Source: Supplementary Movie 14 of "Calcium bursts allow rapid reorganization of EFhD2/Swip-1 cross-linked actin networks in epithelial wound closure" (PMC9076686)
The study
The authors examine what EFhD2/Swip-1 does to actin filaments in vitro, in Drosophila macrophages and wounded pupal epidermis, and in mouse melanoma cells.

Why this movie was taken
To compare random single-cell migration on a flat surface with and without EFhD2. Left panel, labelled B16-F1: wild-type mouse melanoma cells. Right panel, labelled EFhD2 KO: B16-F1-derived cells (clone #10) in which the EFhD2 gene was inactivated by CRISPR/Cas9. Cells were seeded at low density on laminin-coated glass and allowed to spread for 3 h before imaging. Phase contrast, no fluorescent marker; the coloured lines are tracks of individual cells, the colours serving to tell cells apart. Cells that touched each other or divided were excluded from the analysis. The printed clock runs from 00:00:00 to 03:00:00 (h:min:s). Recording was at 60 s intervals; the file has 91 frames, so about 2 min per frame. A scale bar is drawn, but its length is not known here.

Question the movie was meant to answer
Does removing EFhD2 change how B16-F1 cells migrate on a flat laminin surface, and if so how?

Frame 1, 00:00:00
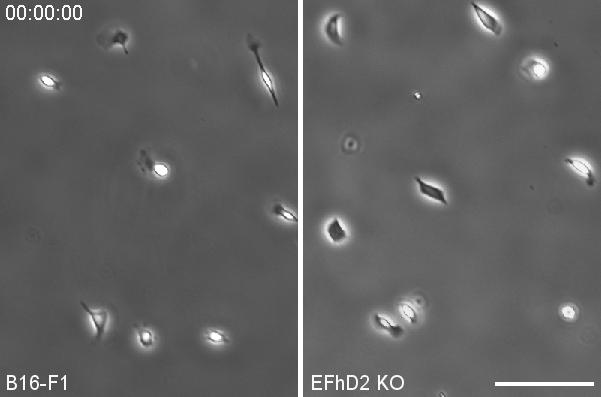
Mouse melanoma cells crawl on laminin by coupling actin assembly to adhesion. Integrins bind the laminin, while at the front Rac signalling activates the Arp2/3 complex, whose branched filaments push out a flat lamellipodium. Adhesions carry the traction, and myosin contraction helps draw in the rear. EFhD2 binds actin filaments and carries calcium-binding EF hands, so it could cross-link or stabilise the lamellipodial network. The knockout tests whether crawling needs it; speed and persistence of direction can change separately, because a cell may move fast yet keep turning.

After 3 h of spreading, both populations are attached but mixed in shape, and probably at different stages of polarisation. Among the wild-type cells, one is a long spindle with a process at each end, two extend a thin, dark sheet from one side of the body, probably a lamellipodium, and several remain compact and bright, meaning thick and little spread. The knockout cells include flattened spindles and polygons, a crescent-shaped cell and rounded bright ones, so losing EFhD2 does not abolish adhesion or spreading. Two knockout cells lie close together and would be excluded if they touch. No tracks exist yet, and shape in so few cells cannot reveal a migration difference.

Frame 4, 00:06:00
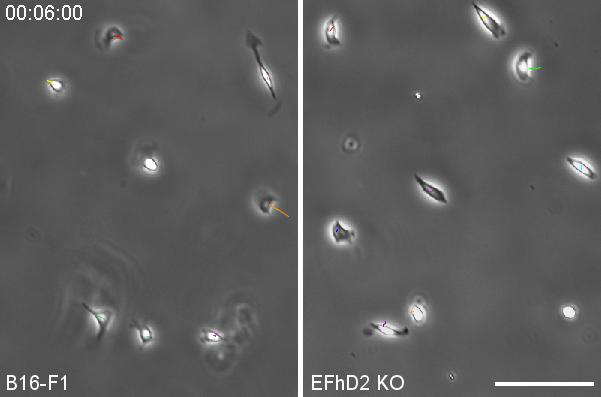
Both populations are already crawling, but the gain comes mainly from cells that polarise and let go at the rear. The wild-type spindle nearest the knockout panel loses its elongated shape within two minutes: its body jumps forward, then slows as it becomes a compact crescent behind a faint, broad rim, probably a lamellipodium. That fast-then-slow order suggests stored tension released when rear adhesions gave way, with myosin probably helping the recoil. The central wild-type cell's body also follows its thin front sheet, while the long spindle, with protrusive ends pointing opposite ways, barely moves.

Among the knockouts, a round cell breaks symmetry into a crescent and advances convex side first, so EFhD2 is not required to polarise or translocate. The polygonal knockout cell extends a new protrusion, and one of the close pair now has processes at both ends, with little net travel. The fastest cell is wild-type, but six minutes cannot establish a difference in speed.

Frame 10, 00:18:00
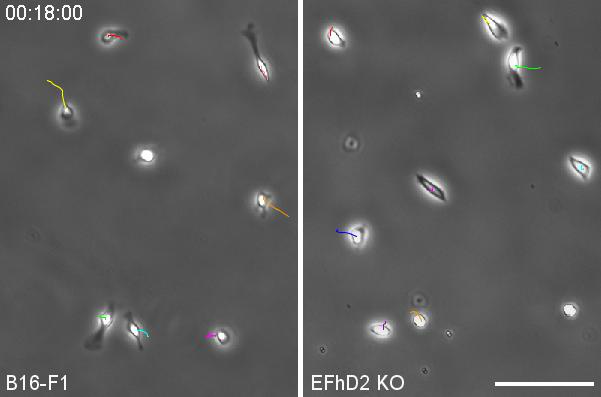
Polarity is being renegotiated in both populations: cells advance when one front wins and stall when two compete. The wild-type cell that turned toward the bottom of its panel now travels steadily behind a dark leading crescent, consistent with one persistent lamellipodium. The long wild-type spindle withdraws its lower process while keeping the broad opposite end, so its two-front deadlock is resolving, and its body already shifts about one body width toward that end. The early fast wild-type cell has nearly stopped, supporting the recoil reading, and the central cell has lost its front sheet and rounded up.

Among the knockouts, the polygonal cell first pulls in its corners, then forms a crescent and accelerates away from its old position, so cells without EFhD2 can also repolarise. The earlier crescent instead slows as it sprouts dark protrusions at both flanks, perhaps because Rac-driven actin assembly split between two fronts. The central spindle barely moves. Persistence varies widely within each genotype, so no EFhD2 effect is established yet.

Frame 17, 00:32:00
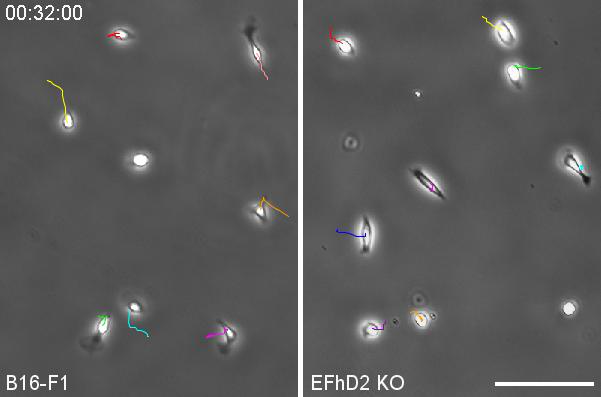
Fronts win and collapse in quick succession, so some cells stall or turn while others press on. The repolarised knockout cell shows a collapse best. Its crescent spreads to both flanks within four minutes, then narrows into a spindle lying across its former path, and forward travel stops. Actin assembly has probably split between the two ends, which pull against each other through their adhesions.

The wild-type cell I called persistent loses its dark leading sheet by 00:24, rounds up and halts, so its persistence was brief. The long wild-type spindle keeps moving its body toward its broad end, so that front has won. A neighbour of the lower wild-type group draws in its lower process, then jumps the opposite way between 00:28 and 00:30 and rounds up, again resembling recoil after rear adhesions release.

One knockout cell shifts into its shrinking protrusion, while the rightmost grows a club-shaped process with little travel. Two compact knockouts, including the first one's close neighbour, hold steady courses without long processes, so sustained crawling does not need EFhD2. Wild-type bodies cover roughly 1.4 times the path of the knockouts here, but the ranges overlap, so no speed difference can be claimed.

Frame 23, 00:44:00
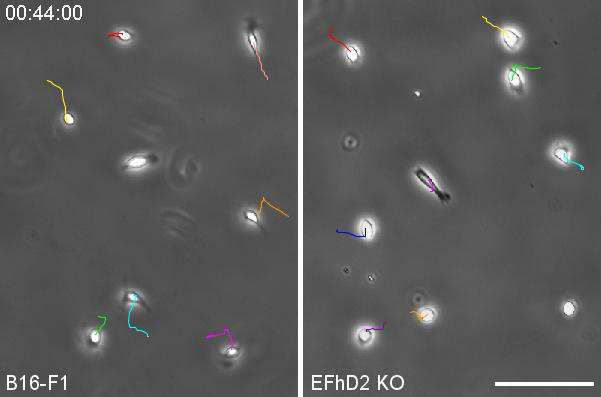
Both populations are again converting a tug-of-war into movement by giving up one end, and the clearest case lacks EFhD2. The rightmost knockout cell spreads a broad fan opposite its club-shaped process by 00:36. Its body then moves toward the fan, and the club is gone by 00:42, after which the cell rounds up. The club was therefore the losing end; probably its adhesions gave way under myosin tension, so rear release does not require EFhD2.

The knockout spindle lying across its old path draws in both ends and becomes a compact oval, ending its stretch without much travel. The central knockout spindle builds a forked foot at one end, yet its body hardly moves, so protrusion alone is not traction.

Among the wild-type cells, one follows its dark sheet and then loses it, another turns sharply behind a new crescent, and the rounded central cell elongates again. Two knockout cells keep slow, fairly straight courses, but both genotypes remain too variable to separate.

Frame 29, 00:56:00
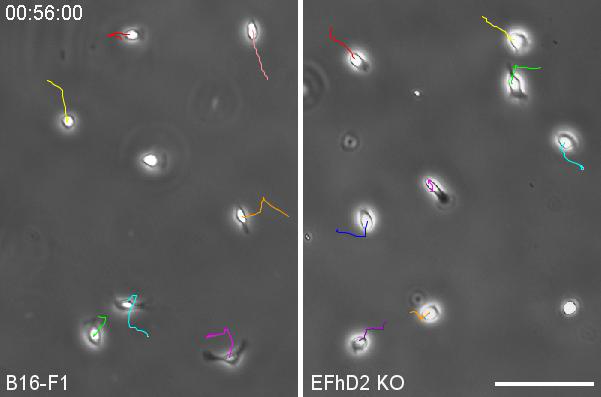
Losing a rear is again what ends a stalemate, this time in the central knockout spindle. Its far end tapers to a point by 00:50, then withdraws between 00:54 and 00:56 while the foot stays put and gains a faint broad rim, probably a new lamellipodium. I read the foot too lightly earlier: it apparently grips well enough to outlast the other end. The track's small backward tick follows the brightening, shortened body and is not real travel.

The rightmost knockout cell, rounded at 00:44, re-forms as a crescent and turns onto a new course, and several other crescent-shaped knockouts keep creeping forward. The knockout beside its neighbour spreads a wide foot away from it.

Among the wild-type cells, the lowest one's crescent stretches into two dark wings while its body slows, probably because actin assembly is pulling to both flanks. The central cell draws its body toward its dark front and compacts, and the former long spindle follows its front until that sheet disappears. Genotypes still overlap.

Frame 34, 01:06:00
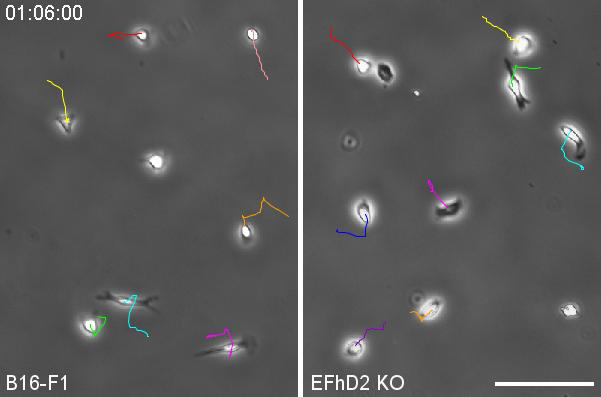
The central knockout cell finally cashes in its rear release: its body slides into the gripping foot by 01:00, and the foot widens into a dark crescent that carries it forward before slowing by 01:06. This supports the view that the foot was well anchored. Contraction of the stretched body, probably by myosin, would give the first jump, and lamellipodial actin assembly the later advance, neither strictly needing EFhD2.

The rightmost knockout instead broadens its crescent into an arc with dark ends by 01:02, then keeps mainly the lower one, so splitting of its front costs it progress. The wild-type cells show the same conflict. The lowest cell's bent wings straighten into a taut spindle, which pulls its body back along its path by about a body width, and its neighbour lengthens with forked ends and stays put. Another wild-type body moves into its dark process and compacts.

The dark body that arrives beside one knockout crosses too far in each two minutes to be crawling; it is probably a drifting, unattached cell. Genotypes still overlap.

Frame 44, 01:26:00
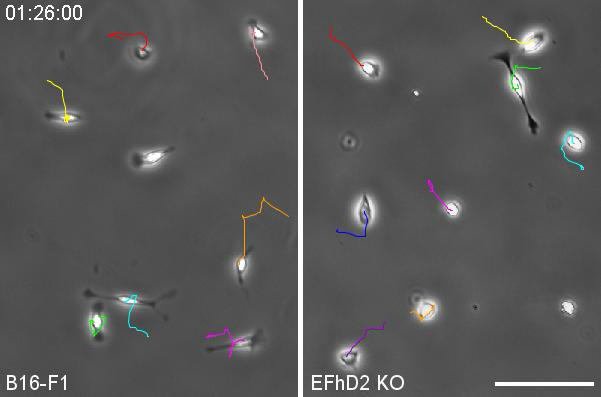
Most knockout cells have lost a working front, and they lag further behind the wild type than at any earlier point. The central knockout's dark crescent fades by 01:12, and the cell rounds up and stops. The rightmost loses its remaining dark end over the same minutes and also rounds up. Without a lamellipodium pushing forward, cortical tension probably pulls the body compact. The knockout beside its neighbour does the opposite: both feet advance, the lower one on a thinning stalk, while its body stays put. Balanced traction probably holds it, so actin-driven protrusion and grip persist without EFhD2. Its neighbour and one low knockout keep creeping. An untracked round knockout cell, motionless since the start, turns irregular and lobed from 01:06; it is probably blebbing and dying.

Among the wild-type cells, one near the knockout panel travels steadily behind a dark front, then slows as it stretches into a spindle. Another turns sharply and flattens, and the lowest edges toward one end. The others stay compact or form two-ended spindles and move little. Wild-type bodies cover nearly twice the knockout path, but one runner supplies much of it, so this lag is suggestive only.

The dark body leaves the field by 01:12, supporting a drifting, unattached cell.

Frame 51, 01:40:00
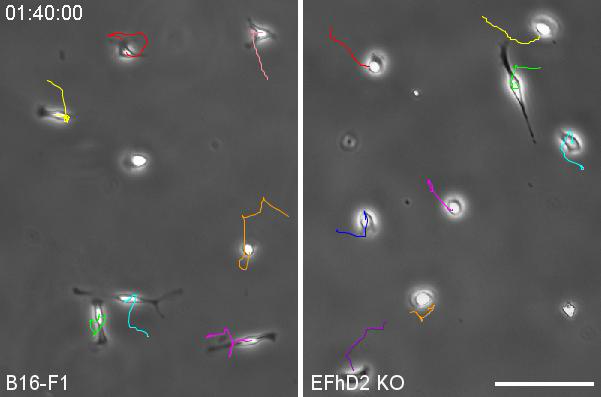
Losing an end moves cells only when the surviving end grips, and here it sends a wild-type cell backwards. The spindle beside the knockout panel loses its lower, leading process between 01:32 and 01:36. Its body then slides back along its old path and rounds up by 01:40, probably because the rear adhesions outlasted the front and myosin pulled the body toward them. The untracked central wild-type cell does the usual thing: its tail withdraws, and its body shifts toward its front and compacts. Three lower wild-type cells remain stretched between opposing ends and barely travel.

The long knockout's lower foot collapses to a thin taper by 01:30, yet its tip stays extended and its body stays put, so the tip probably remains anchored without a spread lamellipodium. Its former neighbour gives the clearest knockout release: it stretches away from the long cell, loses its pointed rear between 01:36 and 01:38, and advances behind a broad new rim. The low knockout also speeds up between 01:34 and 01:40 and runs to the field's edge, and another loses its pointed end and compacts. With these bursts the knockouts match the wild type over this stretch, so their lag is not constant.

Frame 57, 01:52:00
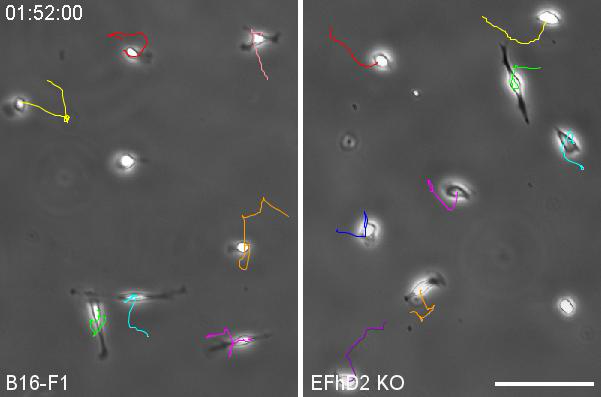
Several knockout cells rebuild a front here, which weakens my idea that most had lost a working one for good. A round low knockout breaks symmetry by 01:44, its body moving toward a new dark crescent. By 01:48 the crescent has stretched into two ends and the advance slows, probably because its actin assembly and traction are split again. The central knockout, rounded since 01:12, flattens into an oval from about 01:46 and creeps off on a new course. Rebuilding polarity therefore does not need EFhD2. The long knockout's thin lower tip withdraws and thickens without moving the body, so that anchor was slowly yielding.

The longest run is still wild-type. The stalled spindle farthest from the knockout panel snaps its body into its dark front between 01:42 and 01:46, then keeps going behind a compact rim, so rear release hands over to sustained protrusion, probably Rac-driven. The three low wild-type spindles keep both ends attached while their bodies only edge along their length, the horizontal one by about a body width. One runner cannot settle the genotype difference.

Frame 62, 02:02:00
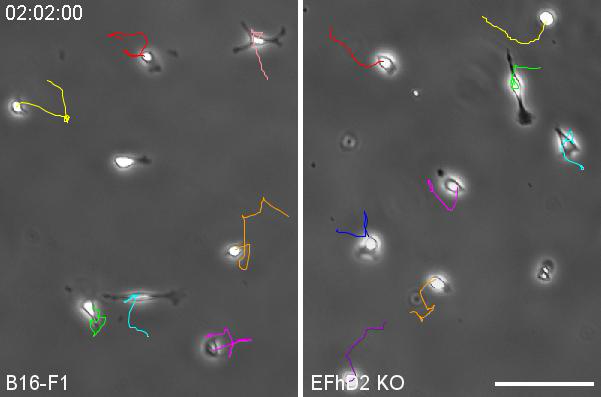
Rear release resolves two-ended stalemates in both genotypes, but with different payoffs. The lowest wild-type spindle snaps its body by more than a body width toward the lower of its two ends between 01:54 and 01:56, then flattens and creeps on. That order again suggests stored tension, probably myosin-driven, giving way to slower protrusion. The vertical spindle farther from the knockout panel gradually withdraws its lower process and draws its body toward the upper end, while the horizontal spindle stays locked. The earlier wild-type runner nearly stops by 01:56.

Among the knockouts, the two-ended crescent loses its lower end by 01:56, shifts toward the other and compacts. The long knockout's lower tip thickens and fans into a dark foot by 02:02 while its body stays put. I misread that anchor as yielding: it has re-spread, probably through renewed actin assembly, so this step does not require EFhD2. Another knockout creeps behind a new front.

The untracked lobed knockout cell, in place until 01:52, is gone from its spot at 01:54; a dark, granular body lies nearby and rests from 01:56. It is probably the same dying cell, torn loose after its membrane failed. Genotypes still overlap.

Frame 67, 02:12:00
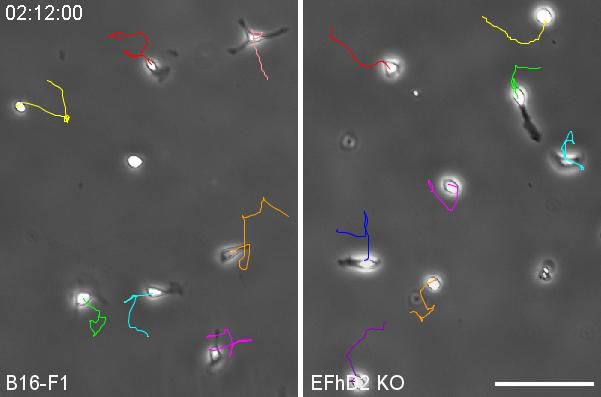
Two of the longest stalemates break within minutes of each other, one in each genotype. The long knockout draws in its upper process between 02:04 and 02:08, and its body slides toward the lower foot. The foot narrows as its tip creeps outward, so the re-spread anchor won. The horizontal wild-type spindle loses one end between 02:04 and 02:06, then moves gradually toward the other. Drifting material overlapped its surviving end at 02:04, so a mechanical nudge cannot be excluded. Both slides are slow, suggesting steady contraction, probably myosin-driven, rather than a snap.

Another knockout advances behind a broad front until about 02:08, then stretches sideways into a spindle and nearly stops, probably because its traction split. A second loses its pointed end and becomes an advancing crescent by 02:10.

Among the wild-type cells, the untracked central one pulls in its process and rounds up, while the lowest becomes two-ended. The knockouts are no longer lagging visibly here.

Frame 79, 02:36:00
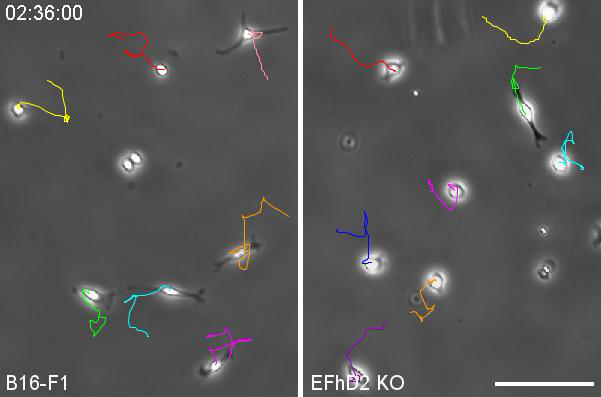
The central wild-type cell divides: its compact, bright body persists until 02:24, is cleft into two by 02:26, and the two bodies sit slightly farther apart by 02:36. Its earlier process withdrawal, which I read as ordinary rounding, was therefore probably mitotic rounding, when cells disassemble most adhesions and stiffen their cortex. Division explains why it carries no track.

Among the knockouts, the long cell's body keeps sliding toward its forked foot, then slows after 02:24 as a trailing process lengthens behind it, restoring two ends. The right-hand crescent reaches a narrow tip toward that foot by 02:20, withdraws it by 02:24 and rounds up. Contact-triggered retraction is possible, but no touch is clear. The low spindle loses one end by 02:20, compacts and edges the other way.

The horizontal wild-type spindle also advances slowly, while others stretch or stall. Most knockouts are now compact and nearly stationary, so their lag returns, though several wild-type cells scarcely travel either.

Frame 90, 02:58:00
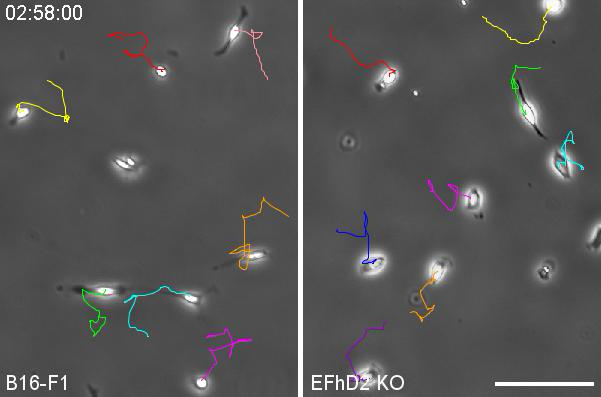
Wild-type cells make most of the gains here, because several stretched bodies side with one end. The horizontal spindle slides toward its leading end, the lowest cell pulls into its lower foot and rounds up by 02:54, and the three-armed cell loses one arm by 02:50 and shifts away from it, probably by myosin contraction against the adhesions that held. The two bodies from the division flatten and elongate side by side, supporting mitosis: daughters normally rebuild adhesions as cortical tension falls.

Among the knockouts, the central round cell forms a dark crescent by 02:50 and advances convex side first, then slows as it narrows. Another grows two opposing feet by 02:48, loses one by 02:54 and reverses toward the other. The long knockout's forked foot shrinks to a taper with little body movement. One low knockout elongates and creeps steadily along its long axis, while the other compact ones flatten and move less. EFhD2 is thus dispensable for repolarising, while the knockouts' shorter paths fit a quantitative defect that these few tracks cannot prove.

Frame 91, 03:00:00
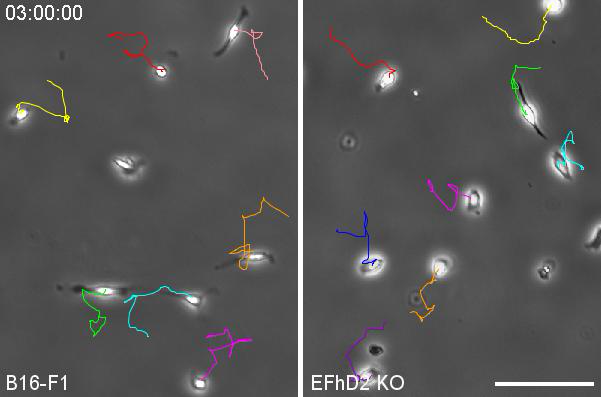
The last two minutes bring shape changes rather than travel. One knockout cell turns from a tilted oval into a rounder, brighter body with only a narrow rim on its leading side, so its long axis has shortened, probably because cortical tension outweighed protrusion. The long knockout and most wild-type spindles hold their two ends, consistent with balanced traction. The dark body beside the lowest knockout arrives in one frame and is probably drifting, not crawling.

The finished tracks refine the comparison. Wild-type paths are about a fifth longer on average, but many loop or double back. Several knockout paths are shorter yet straighter, so the distance from start to end is similar in the two genotypes, slightly larger in the knockouts if anything. One wild-type cell has the shortest path of all, so the ranges overlap. Loss of EFhD2 may therefore slow crawling without abolishing adhesion, polarity or rear release, perhaps through less effective lamellipodia. Speed and directionality need measuring across many cells.

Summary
Mouse melanoma cells crawl on laminin by repeatedly breaking symmetry. A protrusive front, probably driven by Rac and Arp2/3, competes with other ends, and the body moves when one adhesion site outlasts another, probably pulled by myosin. Cells of both genotypes start spread at 00:00 and switch throughout between crescents, two-ended spindles and compact bodies.

Among the wild-type cells, recoil-like jumps occur within the first 6 min and at 00:28–00:30, 01:42–01:46 and 01:54–01:56. Slower slides, as at 02:04–02:12, suggest gradual rear yielding. The untracked central cell rounds up and divides by 02:26.

Knockout cells also polarise and release their rears. The rightmost gives up its club-shaped process by 00:42, the central spindle releases one end by 00:56 and slides into its foot by 01:00, and one upper cell drops its rear at 01:36–01:38 and advances. Many stay compact, around 01:26 and again by 02:36, but several rebuild fronts, notably at 01:44–01:52 and 02:50. One untracked round knockout cell never spreads, turns lobed from 01:06 and probably dies by 01:56. By 03:00 knockout paths are mostly shorter, while wild-type paths loop more.

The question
The movie answers partly. Over 3 h wild-type bodies cover about a fifth more path than knockouts, suggesting that loss of EFhD2 slows crawling modestly. The gap is uneven: it is largest at 01:06–01:26 and absent at 00:44–01:06 and 02:02–02:12. Net displacement is similar, because wild-type cells turn back more; the ratio of net to total path is about 0.36 in wild type and 0.47 in knockouts. Speed therefore appears reduced, while directional persistence appears unchanged or somewhat higher. With seven wild-type and eight knockout tracks, either difference could still be chance (p about 0.07 for path and for that ratio). EFhD2 is not required for adhesion, polarisation or rear release, as knockout cells show at 00:42, 01:00 and 02:50. Other limits are one clone, wide overlap, and cells reaching the field edge. Lamellipodial actin is not visible, so the mechanism stays open.

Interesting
1. Knockout cells appear slower but straighter. In related B16-F10 cells, overexpressed EFhD2 made cells faster and straighter [PMC4536999]; slower knockouts fit that, straighter ones do not. Fewer competing fronts could mean fewer turns, or slower cells may simply have less chance to turn. Confidence is low to moderate. Many more tracks, several clones and EFhD2 re-expression, with persistence compared at matched speed, would test this.

2. Wild-type cells show more abrupt body jumps: four cells move about a body width or more in two minutes, whereas the fastest knockout steps, such as those at 01:36–01:38, reach about two thirds of that. From 01:26 more wild-type cells are also long two-ended spindles, and knockout cells more often look compact. EFhD2 might help cells hold protrusions long enough to build tension, so part of the speed difference could come from recoil. Confidence is low, because one knockout also stretches very far. Faster imaging with adhesion and myosin reporters, traction force microscopy and mild myosin inhibition would test it.

3. The long knockout's lower tip collapses by 01:30, stays extended, then re-spreads by 02:02 before the body slides toward it. A narrow adhesive remnant may preserve a site for a new front. The sequence is clear, but its cause is a guess from one cell. Imaging paxillin and actin together, then severing the tip by laser, would test it.

